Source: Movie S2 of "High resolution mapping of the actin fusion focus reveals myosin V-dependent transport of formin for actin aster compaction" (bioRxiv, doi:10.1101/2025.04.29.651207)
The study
The authors examine how proteins, secretory vesicles and actin are organised at the site where two mating fission yeast cells (Schizosaccharomyces pombe) fuse. The actin fusion focus is an aster-like actin structure assembled there by the formin Fus1.

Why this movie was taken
It is part of a set looking at vesicle behaviour at different stages of mating. This one is from the fusion process (late mating), in a cell with a stable fusion focus, which the authors identify by focal accumulation of Ypt3. The single channel, shown in grey, is GFP-Ypt3, a Rab11-like GTPase that marks secretory vesicles, expressed as an extra copy. No mutation or drug treatment is mentioned for this movie. One panel, live spinning-disk imaging with a 100x objective, one frame every 130 ms, displayed in real time; the printed clock runs from 0 to 9880 ms from the start of imaging. No scale bar is given. The signal photobleaches during mating. The caption does not state the cell's mating type or where the partner cell lies.

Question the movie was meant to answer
Do GFP-Ypt3 signals move in a cell at this stage, and if so where, how far and in what manner?

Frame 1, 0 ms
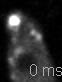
This mating fission yeast cell has concentrated its secretory vesicles at one spot on its projection tip, ready to deliver cell-wall hydrolases where it will fuse with its partner. In other fission yeast work, Ypt3, a Rab11-like GTPase, marks secretory compartments that travel to growth and division sites and often carry wall-building cargo (PMC4833314), and the type V myosin Myo52 moves secretory vesicles along formin-built actin cables. In late mating Fus1 assembles an aster, the fusion focus, that concentrates these vesicles for local wall digestion (PMC9671092), so cargo converges on one point and the wall opens without lysing the cell.

Here GFP-Ypt3 forms one intense accumulation off-centre at the tip, so bright that the display saturates and hides its internal structure; it probably holds many vesicles too close together to resolve. Weaker signal trails just behind it, perhaps vesicles arriving. Dimmer bodies lie along both cell sides and further back, and could be trans-Golgi or endosomal compartments, or vesicle clusters. The rounded region that excludes GFP deeper in the cell is probably the nucleus, less likely a vacuole, and the haze around it is cytosolic Ypt3 or out-of-focus signal. Actin and the partner are not seen. One frame cannot show motion; the 130 ms sampling will test whether puncta run toward the focus, wander or stay put.

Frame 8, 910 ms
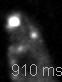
The fusion focus keeps its vesicle store in place while the Ypt3-bearing membranes around it rearrange within a second. The accumulation barely shifts, as expected if Fus1-nucleated actin tethers it. A dim Ypt3 shoulder on its flank, clearest from about 520 ms, suggests vesicles rearranging or gathering at its edge, but saturation would hide any that join the core.

The clearest movement is on the opposite side of the projection, where two bodies become one: the rear one closes on the nearly stationary front one by 260 ms, and by 520 ms they are a single, brighter spot. They could have clustered, docked or fused, or simply overlap below optical resolution. The spot then stays near the cell side rather than running to the focus, which suggests a larger trans-Golgi or endosomal compartment more than a lone vesicle on a cable. The bodies bordering the GFP-excluding region brighten and fade, probably jiggling through the focal plane, without a traceable run to the tip.

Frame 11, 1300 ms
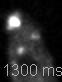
The merged Ypt3 body on the far side of the projection does not last as a compact unit. It dims stepwise from 910 to 1170 ms, and by 1300 ms it is a faint, broadened patch stretching toward the cell side. Bleaching is not the main cause, because the body bordering the GFP-excluding region brightens over the same interval. The spot is probably leaving the focal plane, or splitting back into separate vesicles or compartments. The spreading weakens the idea that the two bodies had fused, and favours loose clustering or overlap. No punctum can be followed from there to the focus, so the lost signal cannot be counted as delivery.

The body beside the GFP-excluding region grows more compact but stays within about its own width, more like confined jiggling than myosin-driven transport. The fusion focus also holds its position and keeps its dim flanking shoulder; slight changes in its outline suggest vesicles shifting at its edge while the store stays anchored.

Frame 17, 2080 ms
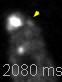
The far-side Ypt3 body, stalled until now, makes a directed run toward the projection tip, the first transport event visible in this cell. It gathers into a compact spot by 1690 ms, moves inward and tipward by 1820 ms, stretches along its path at 1950 ms, and by 2080 ms is a dim spot beside the fusion focus, still separated from it. The authors' arrow follows it. A pause followed by a run of about 0.4 s toward the focus is what Myo52 pulling vesicles along a Fus1-nucleated cable would produce, although neither is labelled. The stretching could be blur from fast travel or a cluster coming apart; faint signal left behind fits the latter, and dimming may also mean it is leaving the focal plane.

This weakens my earlier reading of a static Golgi or endosomal compartment: it was probably transport-competent vesicles, with its fading partly a focus effect. The body by the GFP-excluding region stays put, as does the focus, so motion is selective rather than whole-cell drift.

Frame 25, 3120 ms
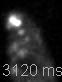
The vesicle run ends at the focus without a visible arrival, and the compartment deeper in the cell now comes apart. By 2210 ms the spot that had run toward the tip is no longer separable, while the saturated core bulges toward the side where it had been. It may have joined the store or left the focal plane, so delivery is plausible but not shown.

The Ypt3 body bordering the GFP-excluding region, compact and stationary until about 2470 ms, dims and broadens, spreads sideways by 2990 ms, and at 3120 ms appears as separate weak patches. One patch, toward the near cell side, lies about a body-width farther tipward than the end of the band did at 2990 ms, so part of the material may be setting off toward the focus; two frames are too few to call it a run. Vesicle release, or membrane loosening, could explain this.

Two puncta now lie between that body and the focus. The rear one is faintly visible at 2990 ms, slightly farther back; the brighter front one appears just behind the focus with no traceable origin. Cytosolic signal rises and the GFP-excluding region fills in at the same moment, so a small focal shift may have brought some of these spots into view. The focus stays anchored while its core becomes narrower and two-lobed, probably as its vesicles rearrange.

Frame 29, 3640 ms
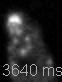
A Ypt3 punctum completes a short tipward run along the near cell side, the fusion focus loosens at its rear, and the deeper compartment changes shape reversibly. The patch that had begun to separate from the compartment at 2990-3120 ms reaches a point roughly halfway to the focus by 3250 ms, having covered more than two of its own widths in 0.26 s; it then stays almost still to 3640 ms. Myo52 hauling cargo and then pausing would give this pattern, although three weak positions make the track less secure than the earlier run.

The punctum just behind the focus shifts sideways and flicks tipward at 3380 ms, but signal is back at its earlier distance by 3510 ms, so no entry into the core is shown. By 3640 ms the two-lobed core has become a smaller, less saturated cap trailing two dim streaks, one ending where that punctum sat. Vesicles on converging actin cables could produce this, as could vesicles spreading back from the core or a focus shift.

The body bordering the GFP-excluding region spreads into a band at 3380 ms, forms a curved strand reaching tipward at 3510 ms, then is largely compact again. My earlier description of it coming apart was too strong: this favours a deformable trans-Golgi/endosomal compartment or loose cluster. A punctum ahead of the strand at 3640 ms lies on a tipward line from the strand's end and might have detached from it, but one occupied nearly the same place at 3250 ms.

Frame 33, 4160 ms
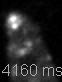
The fusion focus draws its trailing vesicles back into a compact cluster at its base, so the loosening at 3640 ms was transient. By 3770 ms the two streaks have become a hooked strand behind a narrower core. By 4030 ms its rear end has condensed into a distinct spot, which at 4160 ms is as saturated as the core and closer to it. Vesicles converging on a shared actin cable, with Myo52 pulling them in, would explain the gathering and tipward shift. A cluster rising into focus could also brighten this way, and fusion with the membrane cannot be read from it.

The once-still punctum near the cell side fades by 3900 ms without a traceable run. Its central neighbour gives way to a spot farther back, beside the deeper compartment, so it was either displaced rearward or replaced; neither supports delivery. That compartment again stretches tipward and recompacts in place, strengthening the case for a deformable, anchored membrane or cluster. A far-side punctum creeps tipward about its own width, then stalls.

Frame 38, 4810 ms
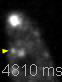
The fusion focus takes its trailing Ypt3 cluster into the main store. The two spots remain separate at 4290 ms, touch by 4420 ms and form one rounded, saturated mass by 4810 ms, as the rear one closes tipward while the front stays nearly in place. This supports vesicles being drawn to a shared point, probably by Myo52 on Fus1-nucleated actin. It shows coalescence, not exocytosis: vesicles may simply be packed together below optical resolution.

The deeper compartment stays compact and anchored, while its tipward neighbour fades by 4420 ms with no track to the focus, so defocus or dispersal is as likely as transport. A punctum near the adjacent cell side becomes distinct by 4550 ms and carries the authors' arrow at 4810 ms; so far it has shifted only slightly inward and rearward, so it is not yet a run. On the far side, a faint spot appears farther tipward at 4810 ms, possibly one fast step, but the link is uncertain. The punctum behind it resumes its slow creep tipward, by a little under its own width to 4420 ms, then stalls again.

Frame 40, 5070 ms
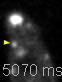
The Ypt3 punctum near the cell side now starts a directed run toward the fusion focus, so the slight inward and rearward shift seen earlier was only its prelude. It takes two successive tipward steps of similar size, each less than about its own width per 130 ms, and stays compact along the cell side. The anchored compartment beside it does not follow, which rules out whole-cell drift. Steady, one-way travel is what Myo52 hauling a vesicle along a Fus1-nucleated cable would produce, and it argues against random jiggling; the punctum is still well short of the focus.

The compartment stretches obliquely, then broadens and dims in place, again deforming or defocusing without travelling. On the far side, the tipward spot fades at 4940 ms and one appears close to the focus at 5070 ms; this could be one fast vesicle, but the track is broken. The focus compacts at its rear and widens toward that side as its dim shoulder reaches saturation, probably vesicles repacking.

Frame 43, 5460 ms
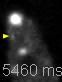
The Ypt3 punctum keeps running toward the fusion focus, extending its directed travel to about 0.65 s. It takes three more tipward steps along the cell side, the middle one about half as long as the others, and closes a little under half of its remaining gap to the focus. The uneven but never reversed stepping strengthens the case for Myo52 pulling it along a cable near the cortex. It dims as it goes, while the deeper compartment brightens, so bleaching is not the main cause; it is probably tilting out of the focal plane or shedding vesicles.

That compartment recondenses from its diffuse state into a bright, compact body almost in place, again deformable but anchored. On the far side, the spot near the focus spreads and fades without visibly joining it, and the stalled punctum farther back slides slightly rearward before blurring, so not all Ypt3 motion is tipward. The focus holds its position and rounds up.

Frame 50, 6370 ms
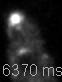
The directed run along the cell side stops before a visible arrival: from 5590 to 5980 ms the Ypt3 punctum makes no further net progress. It first blurs into a faint, elongated patch, then at 5850 ms is a compact spot again, almost exactly where the run ended at 5460 ms, and a trace remains there at 6240 ms. Re-forming in the same place favours a pause, with some movement in depth, over dispersal into smaller vesicles. By 6370 ms only a dim streak along that side reaches the base of the focus; it is a plausible route, not proof of delivery.

A new spot emerges just behind the focus at 6240 ms and is clearer at 6370 ms. With no track leading to it, it could be arriving cargo or vesicles loosening from the still-anchored store.

The deeper compartment stays put but lengthens along the edge of the GFP-excluding region, as a flexible membrane or cluster held beside the nucleus might. On the far side, signal shifts slightly tipward by 5720 ms, fades, then returns nearby, probably confined motion through the focal plane.

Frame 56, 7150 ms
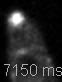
Directed transport pauses over this interval: no Ypt3 punctum runs toward the focus, although the fusion focus stays anchored at the tip. The spot just behind it broadens, brightens against the core at 6630 ms, then fades to almost nothing by 7150 ms. It could have been absorbed, dispersed or moved out of focus; because it never visibly travels into the saturated core, delivery remains unproven. The streak along the cell side also disappears early, so it was short-lived cargo or haze rather than a lasting vesicle-lined route.

The deeper compartment is compact and brightest at 6500 ms, then dims and broadens in place, extending weakly along the GFP-excluding region by 7020 ms. This again fits an anchored, deformable membrane or cluster, with defocus and some bleaching probably contributing.

On the far side, a punctum stays nearly still until 6760 ms, then creeps rearward and toward the cell side, by roughly its own width. That slow movement away from the focus looks more like diffusion or a tethered compartment than Myo52-driven delivery.

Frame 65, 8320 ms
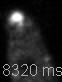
A Ypt3 carrier makes the fastest directed run so far, ending the pause in transport. A compact punctum appears near the cell side at 7280 ms and by 7540 ms has travelled straight along that side about a third of the way to the fusion focus, averaging slightly more than its own width per 130 ms, about twice the pace of the 4810-5460 ms run. A faint, blurred continuation at 7670 ms keeps the same step, bringing it a little under halfway, and it is lost by 7800 ms. Its elongation along the path probably reflects rapid travel, as expected if Myo52 pulls it on a cable. It passes the deeper compartment without dragging it tipward.

Dim signal gathers behind the focus at 7930 ms, lengthens into a rearward streak at 8060 ms, and is brighter at the core's base by 8320 ms. The timing suits arriving cargo, since the carrier at its last pace would need only two or three more frames, but vesicles loosening from the store fit too.

The deeper compartment spreads into weak patches and is no longer distinct, so "anchored" described only its earlier behaviour; dispersal or defocus is likelier than bleaching, since the far-side punctum persists, jiggling in place.

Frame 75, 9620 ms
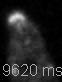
The fusion focus opens from a compact store into a thin layer lining the projection tip, with a hollow behind it. Its core loses saturation and shows a hooked rear strand from 8580 to 8840 ms. By 8970 ms it is a broad dome; at 9490 ms it is briefly a ring with two bright lobes and a dim centre; by 9620 ms it is a crescent following the tip cortex, with a weak streak behind its hollow underside. Its signal falls by about a sixth while the cytosol hardly dims, so bleaching alone is an unlikely cause, and bleaching would not create the hollow. Vesicles are probably redistributing along the membrane, perhaps as some cargo is consumed by exocytosis, and part of the crescent may be Ypt3 on the plasma membrane, where it is also found in dividing cells (PMC4833314). A focal shift could expose the same shape.

A Ypt3 body at the rear of the imaged region brightens from 8840 ms and then stays in place. Mid-cell, a diffuse patch near the edge of the GFP-excluding region at 9100 ms condenses into a punctum that moves tipward by about two widths by 9360 ms, then stalls well short of the focus; this may be another short directed run, though its start is ill-defined. The far-side punctum shifts inward and tipward, returns, then fades, which fits confined motion rather than delivery.

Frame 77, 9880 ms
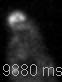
The fusion focus keeps its vesicles at the tip but keeps rearranging them. Its Ypt3 crescent brightens at one end at 9750 ms, then by 9880 ms closes into a small ring-like cluster with two lobes and a dim centre, a shape it already took at 9490 ms. The total signal at the focus does not recover, so this is redistribution, not refilling. Switching between ring and crescent within two or three frames favours vesicles shuffling around a persistent focus, or small focal shifts, over an aster loosening for good. The narrow streak behind it becomes a broad, weak band, perhaps vesicles spread over several converging cables.

The mid-cell punctum is no longer distinct by 9750 ms and has no track to the focus. Faint patches near one cell side and beside the GFP-excluding region appear too briefly to count as transport, while the rear body stays in place.

Across the movie, Ypt3 signals do move: a few make directed, sub-second runs, all of them toward the anchored focus, while others jiggle, stall or creep slowly either way. Final entry and exocytosis were never resolved; Myo52-driven transport remains the likely mechanism, not tested in this cell.

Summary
A mating fission yeast cell must deliver wall-digesting hydrolases to one point to fuse without lysing. In other work, Fus1 assembles an actin aster that concentrates vesicles transported by Myo52 (PMC9671092); neither protein is labelled here. This cell keeps a Ypt3 store at its projection tip for all 9.9 s. Carriers run toward it at about 1690-2080, 4810-5460 and 7280-7670 ms, and less securely at 2990-3250 and 9100-9360 ms, separated by intervals when Ypt3 bodies jiggle, creep or stall. The store loosens at 3640 ms, forms a trailing cluster by 4160 ms and becomes one mass by 4810 ms. After about 8.5 s it loses signal and opens, switching between a two-lobed ring (9490, 9880 ms) and a crescent (9620 ms). A compartment beside the GFP-excluding region, probably trans-Golgi, endosome or a vesicle cluster, repeatedly deforms in place, then becomes indistinct by 8320 ms. Bleaching dims the later frames, but local brightening, the hollow and the carrier runs are not explained by it.

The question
Yes, Ypt3 signals move, and the fast movements are directed toward the fusion focus: every track with brisk steps in the same direction over three or more frames points tipward, none rearward. The clearest lasts about 0.65 s (4810-5460 ms): a punctum steps along the cell side without reversing, by less than its own width per frame, and closes somewhat more than half of its distance to the near edge of the focus before pausing. A faster carrier, at about twice that pace, covers a third of the way by 7540 ms and is faintly followed to a little under half by 7670 ms; another runs from the opposite side at 1690-2080 ms. Most runs last only three to six frames and start within the projection. In a companion early-mating movie at the same frame rate, a carrier can be followed for over a second along the cell side and another moves away from a cell end, so transport in this fusing cell looks shorter-ranged and more one-way, though this compares single cells. Other bodies stay local: the far-side punctum moves to and fro by one to two widths for several seconds. Without a scale bar, absolute distance and speed are unavailable. Carriers disappear before resolved entry, so delivery and exocytosis are not shown.

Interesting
The focus changes from a compact store to a hollow crescent or ring (8970-9880 ms), losing signal faster than the cytosol, so vesicles may spread along the tip membrane, be consumed, or leave a vesicle-poor centre. The shape change is clear, but its cause is uncertain because a focal shift or desaturation could reveal it. Fast z-stacks with Fus1 and an exocyst marker would test this.

A deeper compartment stretches tipward and recompacts in place (3380-4160 ms), and short tipward tracks start at its flank (2990-3250 ms) and perhaps at its strand (3380-3640 ms), which could mean that an anchored Golgi or endosomal membrane supplies carriers. I am fairly confident that it deforms, less so that it releases vesicles. Co-imaging trans-Golgi and endosomal markers, with photoactivated Ypt3, would identify it and trace its cargo.

Some carriers pause before or after running (before 1690 ms; 3250-3640 ms; 5590-5980 ms), suggesting intermittent attachment to cables. Confidence is moderate, since leaving the focal plane can mimic a pause, but one spot re-formed where it had stopped (5850 ms). The study's companion movie of cells depleted of Myo52 shows Ypt3 scattered instead of focused before fusion, which supports Myo52 as the carrier; three-dimensional tracking with labelled actin and Myo52 would test it run by run.

